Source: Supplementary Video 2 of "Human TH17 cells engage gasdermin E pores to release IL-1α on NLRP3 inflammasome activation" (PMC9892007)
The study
The authors study which cytokines human Th17 cells make and how they release them, and test whether what Th17 cells secrete affects how monocytes handle the fungus Candida albicans.

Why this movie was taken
It is one of four conditions (medium only, Th17 supernatant, Th17 supernatant depleted of IL-1α, recombinant IL-1α); this is the Th17 supernatant condition. Human CD14+ blood monocytes were kept for 18 h with supernatant from Th17 cells stimulated for 5 days with anti-CD3 and anti-CD28 antibodies. Heat-killed, FITC-labelled C. albicans yeast was then added and imaged for 5 h at 37 °C and 5% CO2. Bright-field shows the cells; green is FITC on the yeast. 10x objective, NA 0.35. The frame has four panels, probably the four fields imaged per well; they are not labelled. No clock or scale bar is visible. The methods give 10-min intervals, but 151 frames over 5 h would be about 2 min apart, so the interval is unsure.

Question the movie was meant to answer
How do monocytes pretreated with Th17 supernatant interact with the labelled yeast over time, and what happens to the green signal?

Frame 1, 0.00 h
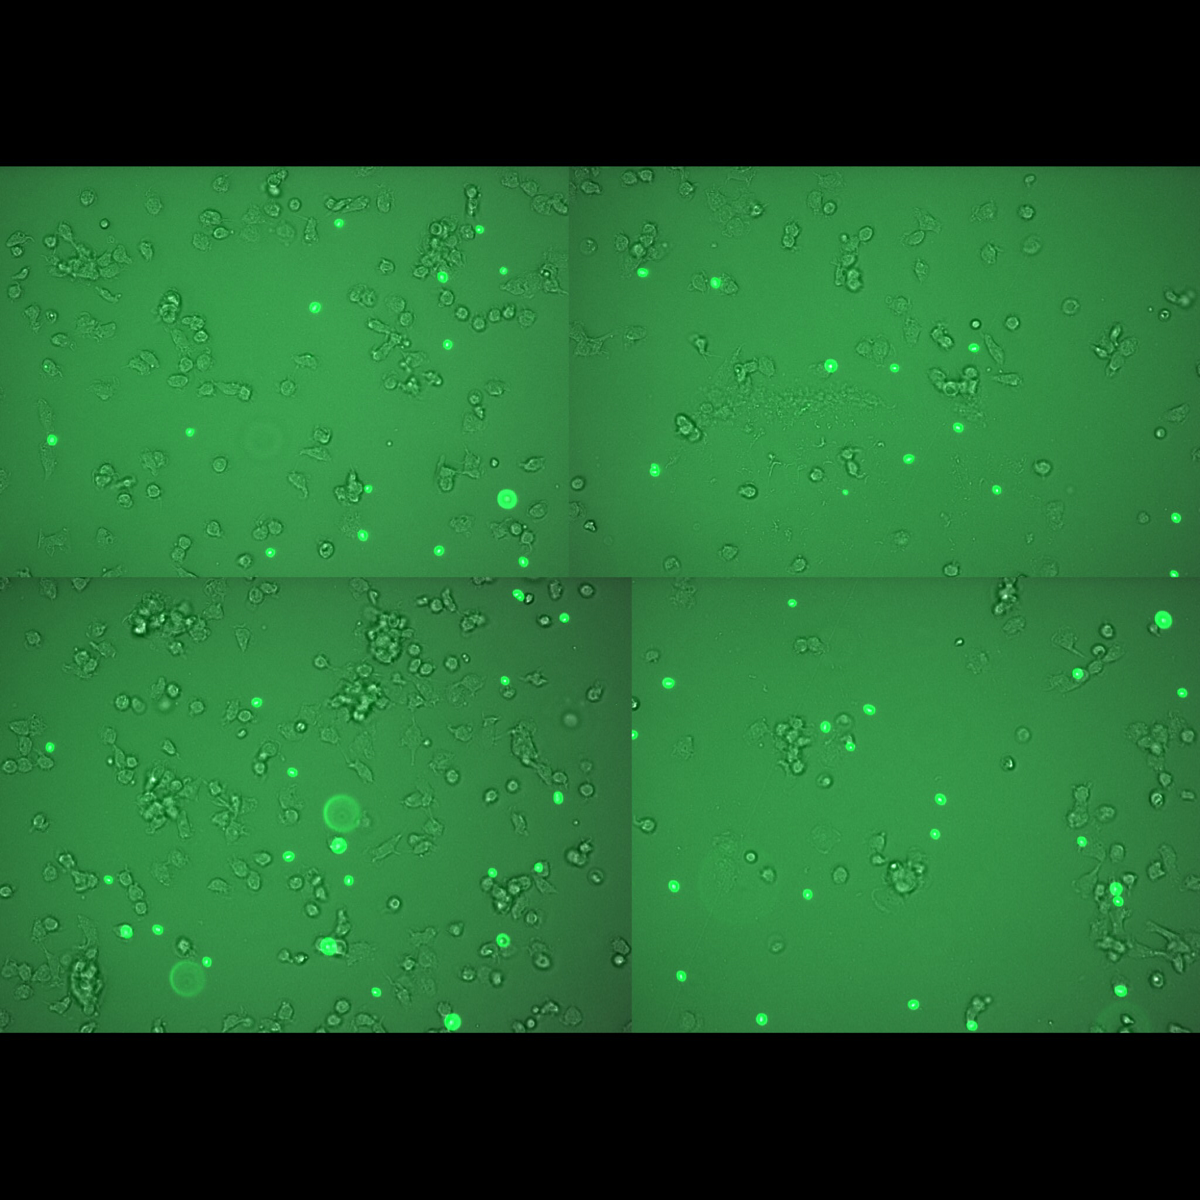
Human blood monocytes are meeting a fungus that cannot fight back: heat-killed Candida albicans yeast neither bud nor form hyphae, so uptake and processing depend on the monocytes. In other work, human monocytes ingest heat-killed Candida mainly through the β-glucan receptor Dectin-1, with complement receptor 3 adding little (PMC4643028). FITC dims at low pH, and phagosomes around heat-killed Candida acidified within about 2-4 min in mouse macrophages (PMC4324242). Fresh human monocytes, however, held theirs near pH 7.7 for 30 min (PMC6405516), so signal loss inside a cell could mean acidification, oxidation or degradation, and bleaching or focus drift could mimic it. The experiment asks how 18 h in Th17 supernatant, which contains IL-1α among other cytokines, sets this response.

The monocytes are already adherent and varied: some are round, others flattened or elongated with drawn-out processes, and many sit in clumps, which suggests activation and cell-cell adhesion. In the medium-only movie they start rounder, so the supernatant may contribute, but that is one well. Most yeast are bright, compact and lie free between the cells, greatly outnumbered by them. A few touch single monocytes or clump edges, but at this resolution contact cannot be told from ingestion. The large, faint rings are probably yeast still sinking out of focus, so the encounter is just beginning.

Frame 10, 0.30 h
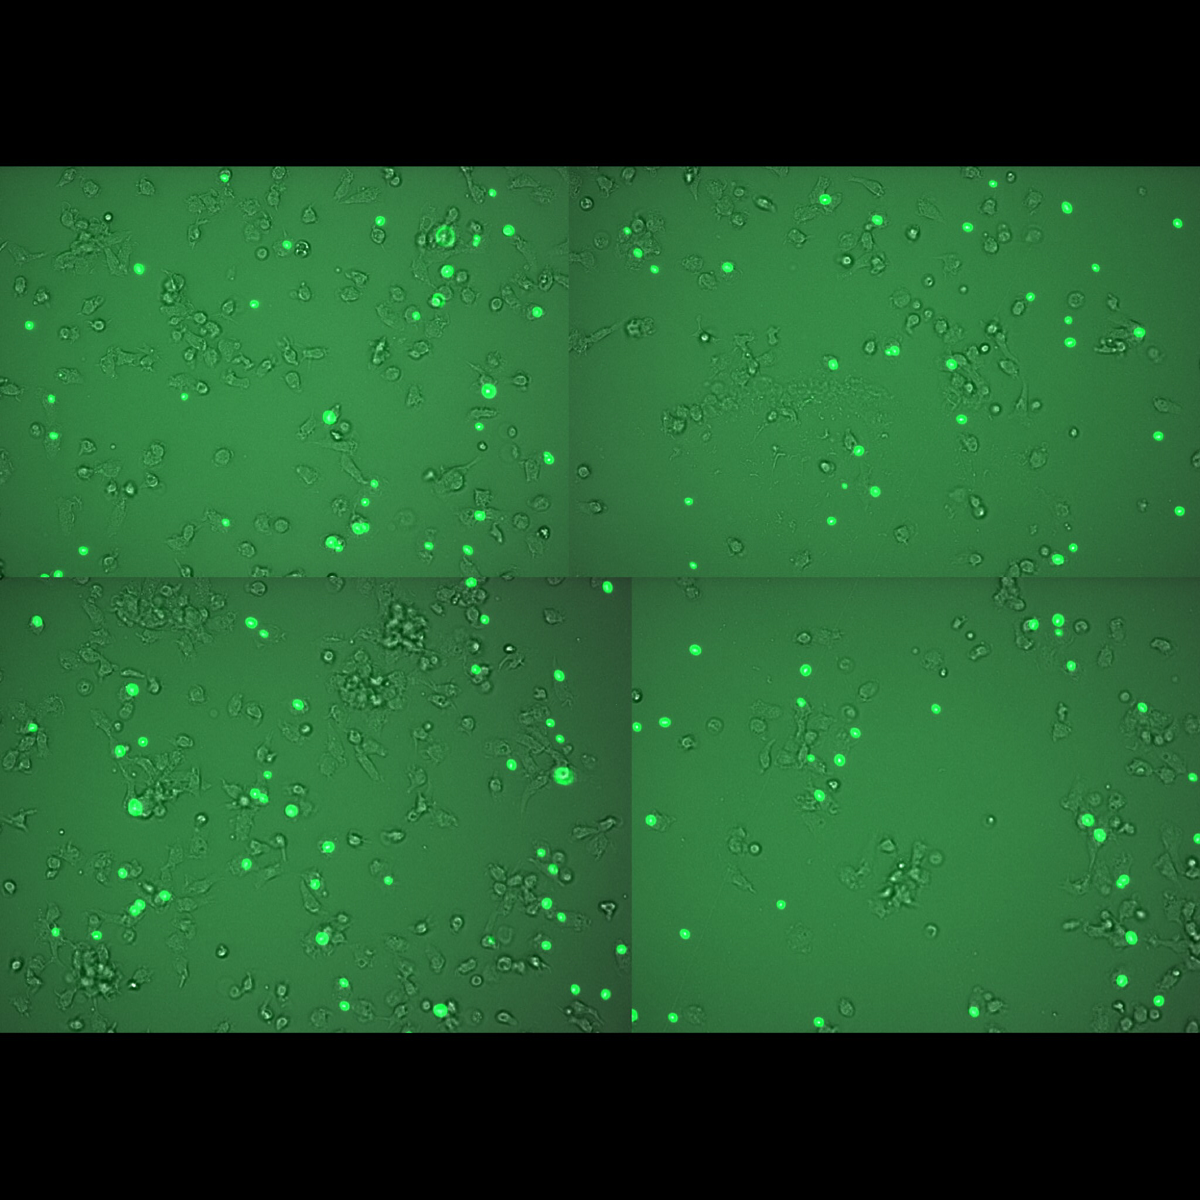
Yeast delivery still dominates this interval: settling Candida are raining onto the monocyte layer, so more particles come within reach of each cell. Sharp, bright yeast have roughly doubled in most fields, while the large faint rings came and went and have almost gone, supporting the earlier reading that they were sinking yeast. The increase in FITC signal therefore reports arrival, not growth or uptake.

The monocytes are crawling and reshaping; more are flattened or drawn out, and some clumps, including the isolated one in the sparsest field, have loosened and spread. This implies active actin remodelling and adhesion, though warming or settling after yeast addition could contribute. More yeast now sit against cells or clump edges, some in pairs or small groups, probably through both chance landing and wall-receptor binding. Yeast touching cells remain about as bright as free ones, so nothing yet shows acidification or digestion, and ingestion remains unproven at this resolution.

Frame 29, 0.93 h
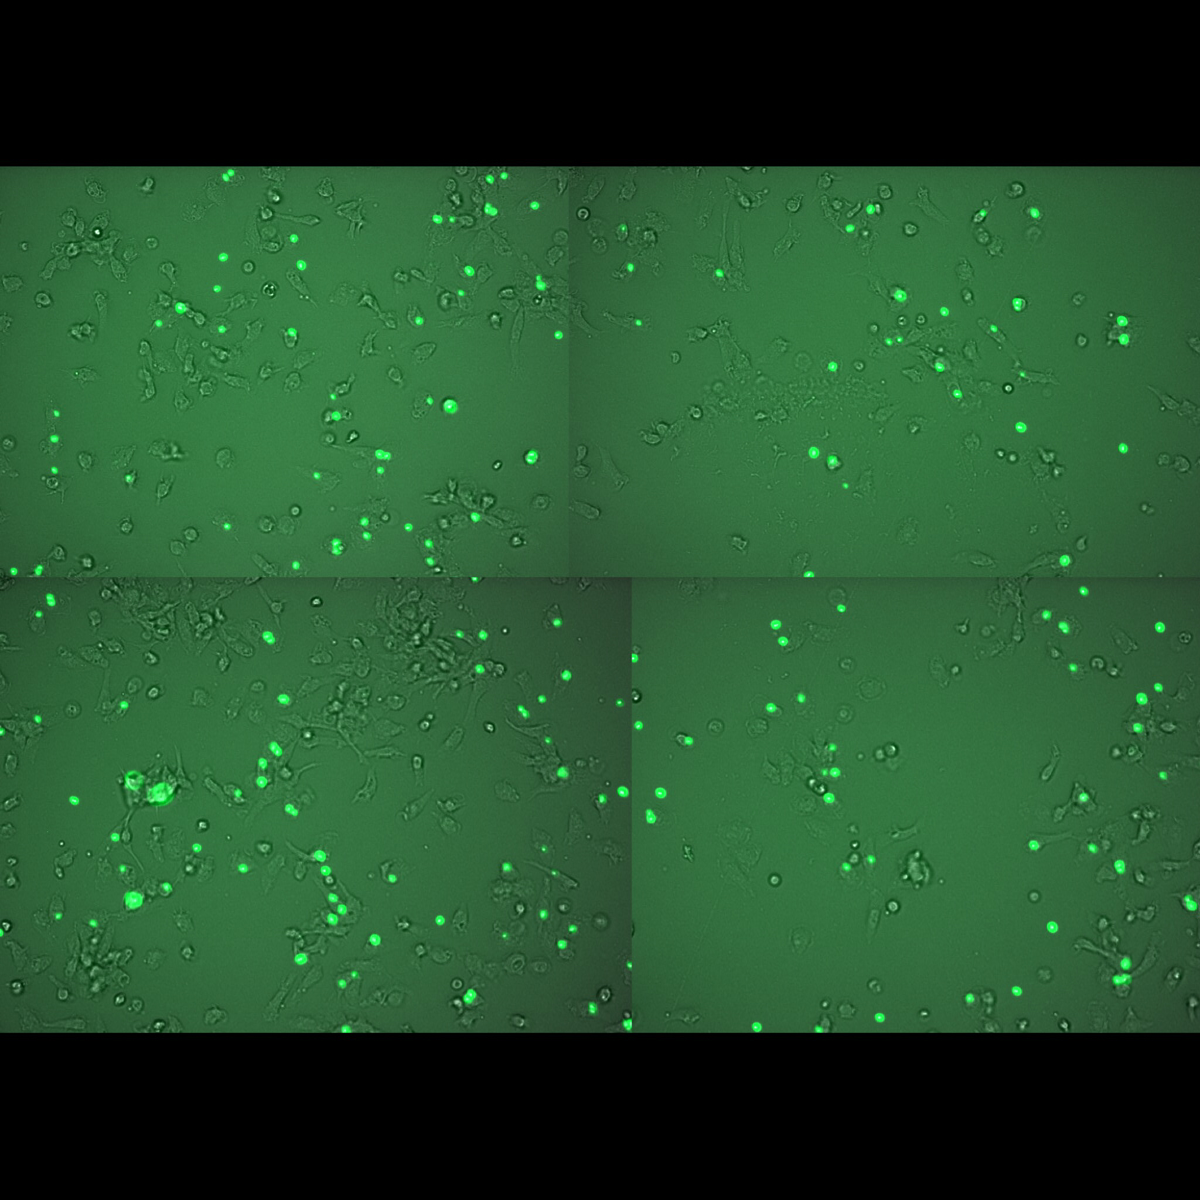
The monocytes have moved from meeting yeast to gathering and handling them. In the densest field, cells already around one bright yeast aggregate pull into a tight knot as a second bright body joins it near 0.6 h; by the end their combined FITC signal is broad and irregular. Dead yeast cannot crawl, so this packing probably reflects monocytes binding, dragging and perhaps engulfing them, with actomyosin supplying the force. Other yeast line up along cells or processes, though loose ones may simply roll.

Delivery is mostly over: a few late, out-of-focus yeast appear near 0.50 h, then the count levels off. The monocytes polarise further, and spindle-shaped cells stretch out of several clumps. The isolated clump sheds cells and shrinks to a small knot, so its earlier spreading was partly dispersal.

Yeast beside cells now look smaller and dimmer, but drifting yeast fade about as much and the background falls too, so bleaching explains most of it. Nothing yet shows dimming that depends on contact with a monocyte.

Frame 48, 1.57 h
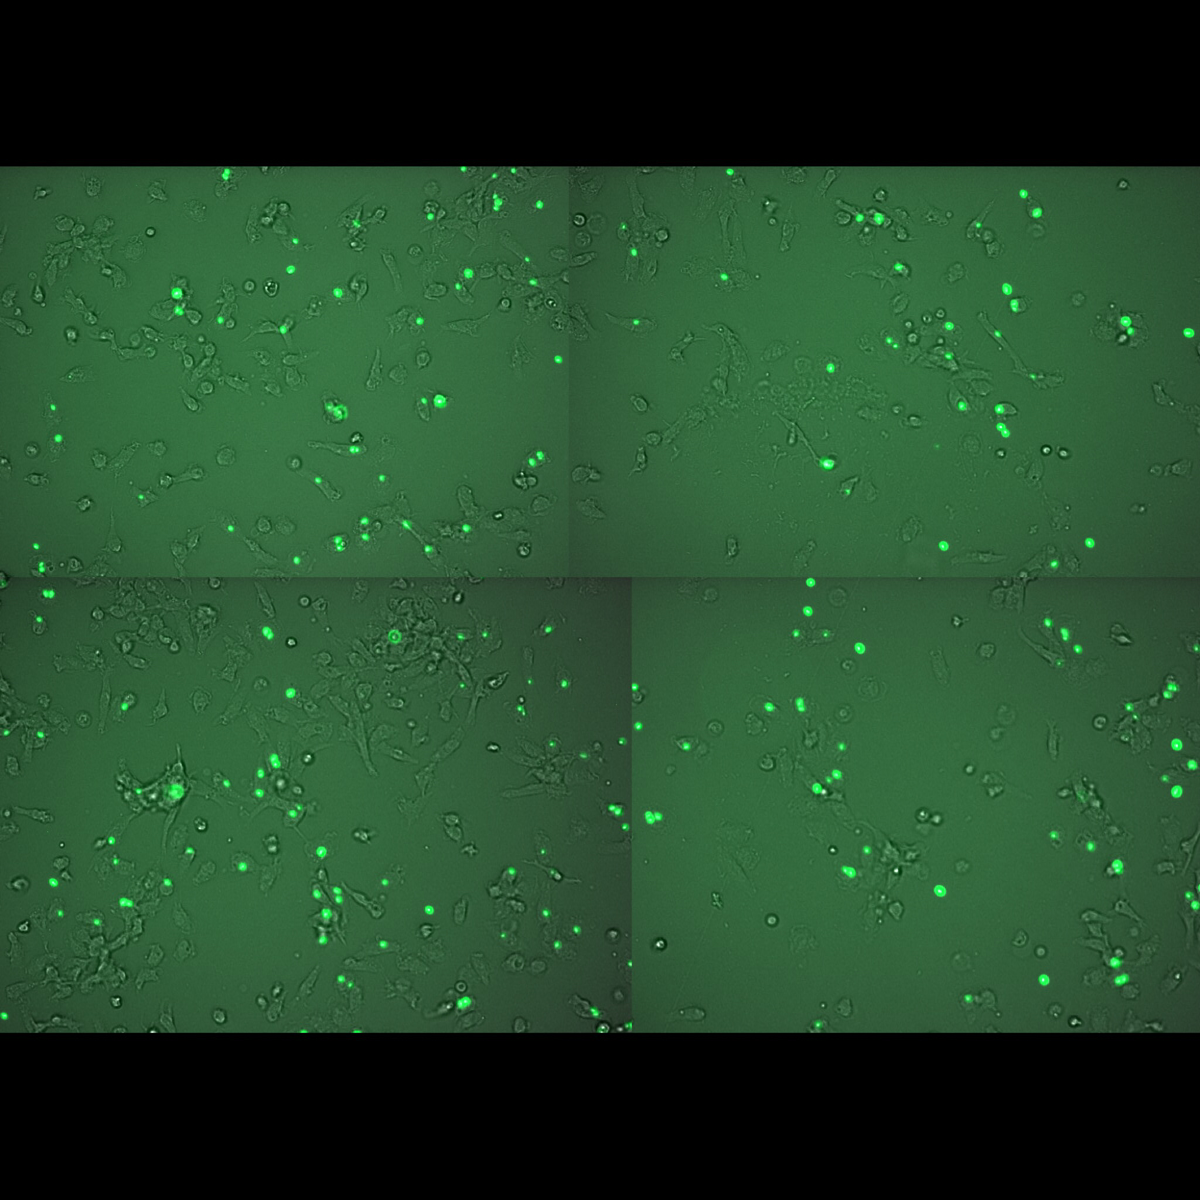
The monocytes are now actively capturing yeast, and the first convincing local FITC loss appears. In one field, a small round monocyte already carrying one yeast meets a second at about 1.1-1.2 h, and the two yeast close into one bright body on it. Only afterwards, near 1.33 h, does a second monocyte touch this group with a long process, so that process did not gather them. Receptor binding probably holds them, though engulfment is unresolved.

A bright yeast on a monocyte in the sparsest field stays bright until 1.17 h, then loses about three quarters of its signal by 1.37 h, leaving a faint smear while neighbouring yeast remain bright. Bleaching would hit the neighbours too. Loss inside a phagosome, through acidification or oxidation of the dye, fits best; defocus or displacement could still explain it.

The large cell-yeast knot loses about half its signal over the interval, leaving one main bright body as its cells spread processes again. This could be quenching, dispersal or a focus change on top of bleaching. The sparse field's small knot likewise reopens, and a monocyte stretches between it and a nearby yeast group, so clumping is reversible. Most yeast remain bright, so processing is patchy.

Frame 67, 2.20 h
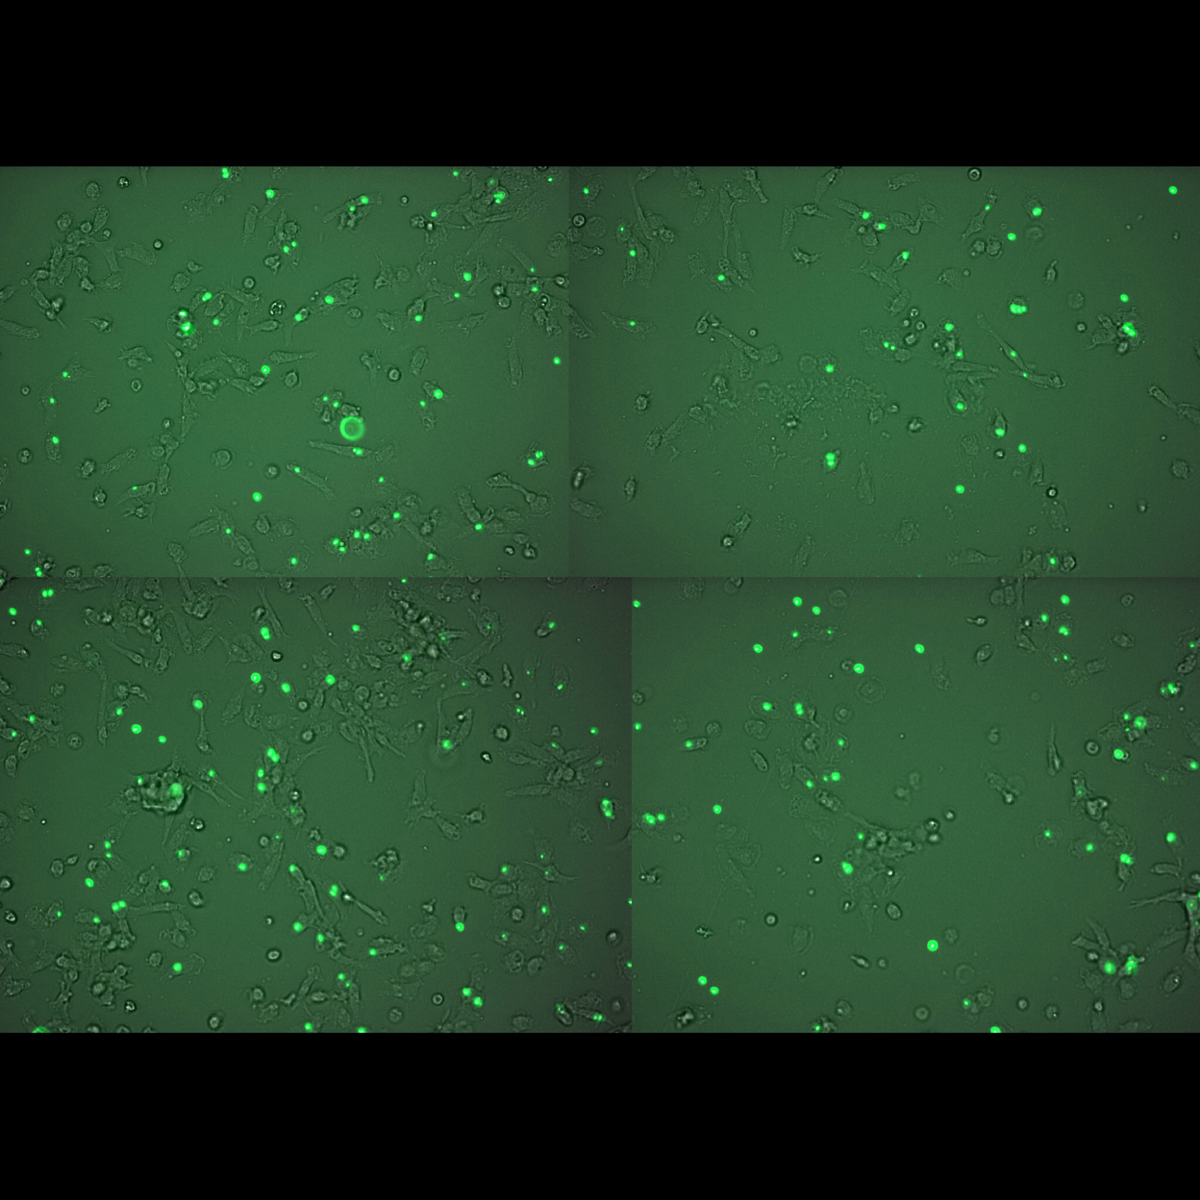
The monocytes are repositioning yeast and re-forming clusters, with a few local FITC changes. The large knot in the densest field, spread at 1.57 h, quickly rounds back into a compact mass and keeps a bright body at its edge, so its earlier dimming was not complete quenching. Nearby, a tight cell-yeast group opens into elongated monocytes with yeast at or near their ends, probably carried as the cells crawl. In the sparsest field, cells draw into a band, while two bright yeast stay within a tightening cluster. Free yeast drift through open space, so motion alone does not prove capture.

The long process lets go of its yeast pair by 1.80 h, but the small round monocyte keeps both, and cell and cargo turn as one unit. Touch by the process was brief; the hold of the small cell is not. In another monocyte, at the edge of the sparsest field, bright yeast fade between 1.9 and 2.13 h to hollow, outlined rings as the cell rounds up. That could be quenching or a lift out of focus. The faint smear in a sparse-field clump stays weak, favouring lasting loss over brief defocus.

Near the end, a flat monocyte spreads onto a group of three yeast that had lain with no clear cell over it since about 1 h, probably a fresh uptake attempt. Most yeast remain bright, and occasional out-of-focus yeast show that some are still suspended.

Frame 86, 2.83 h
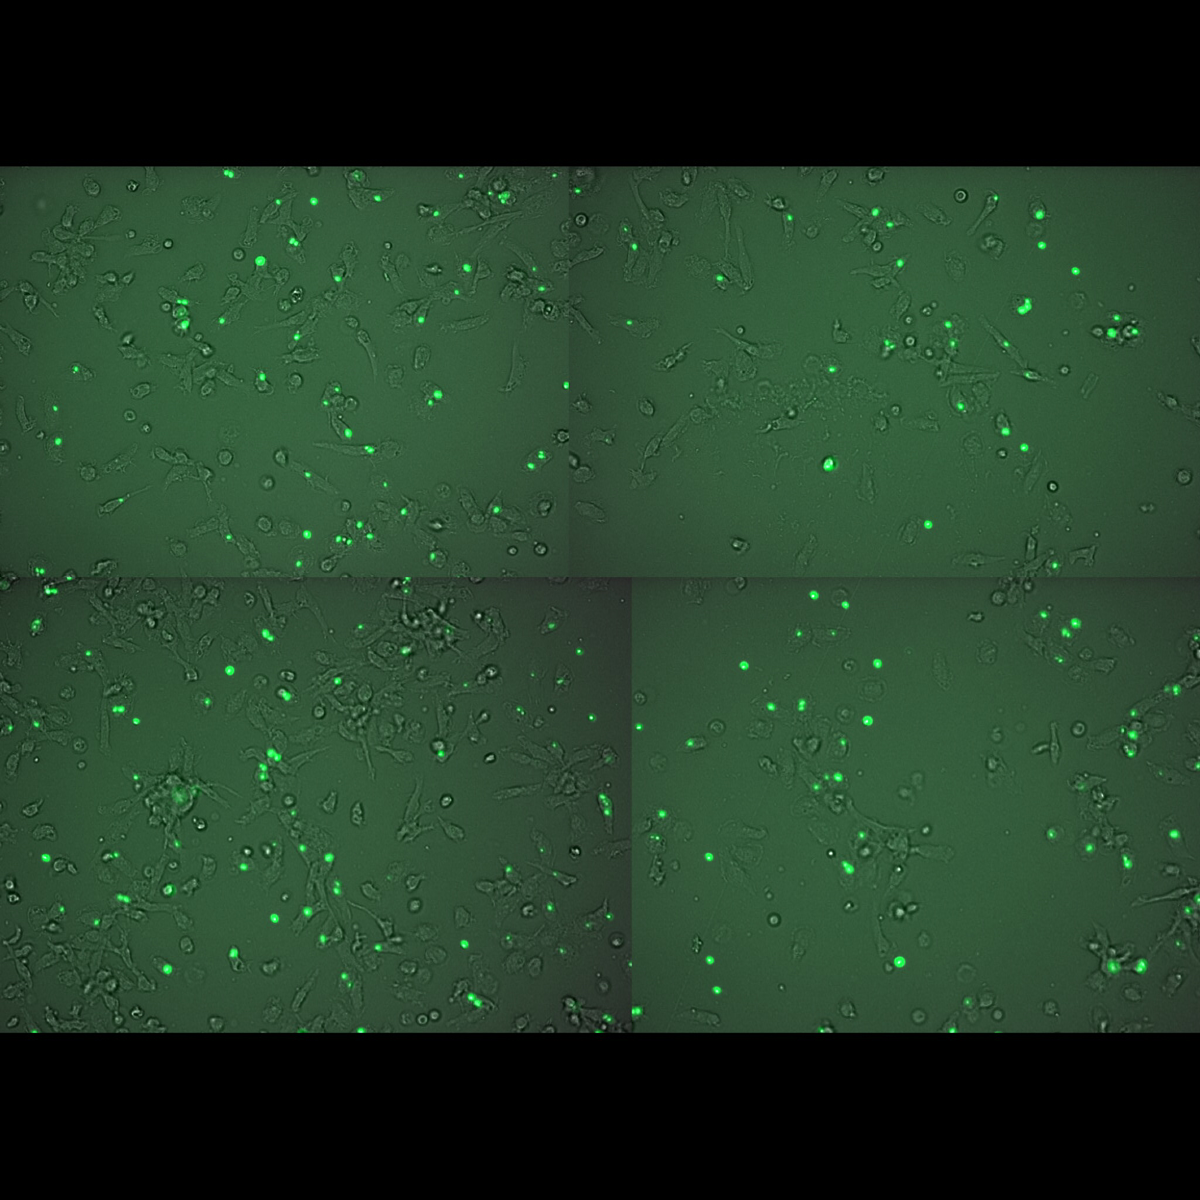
A monocyte now gives the clearest sign of yeast uptake. In the sparsest field, the cell that spread onto three yeast covers two of them; between 2.23 and 2.43 h those two shrink to small spots with about 70% less FITC and move off with the cell, while the third, just beside it, stays bright. Bleaching or a field-wide focus change should have dimmed all three, and the two had faded only slowly while uncovered, so this fits engulfment followed by loss of dye signal in the phagosome. Acidification or oxidation could do that; membrane or depth effects are less likely.

In the large knot of the densest field, the bright body fades through 2.5 h and is gone by about 2.7 h, leaving a weak, diffuse signal, and the cells open into a star of radiating processes. Quenching, sharing of the yeast among cells or a change in depth as the knot flattens could explain this; it brightened again once before.

A small, dim yeast stays with one monocyte as that cell stretches into a spindle, which favours firm binding or ingestion over chance contact. A cluster in another field separates its merged signal into distinct bright yeast among rounded cells: redistribution rather than loss. In the sparsest field, the band contracts, then extends long processes, while the yeast at its edge stays bright. A late ring settles at 2.30 h, so arrival still feeds encounters.

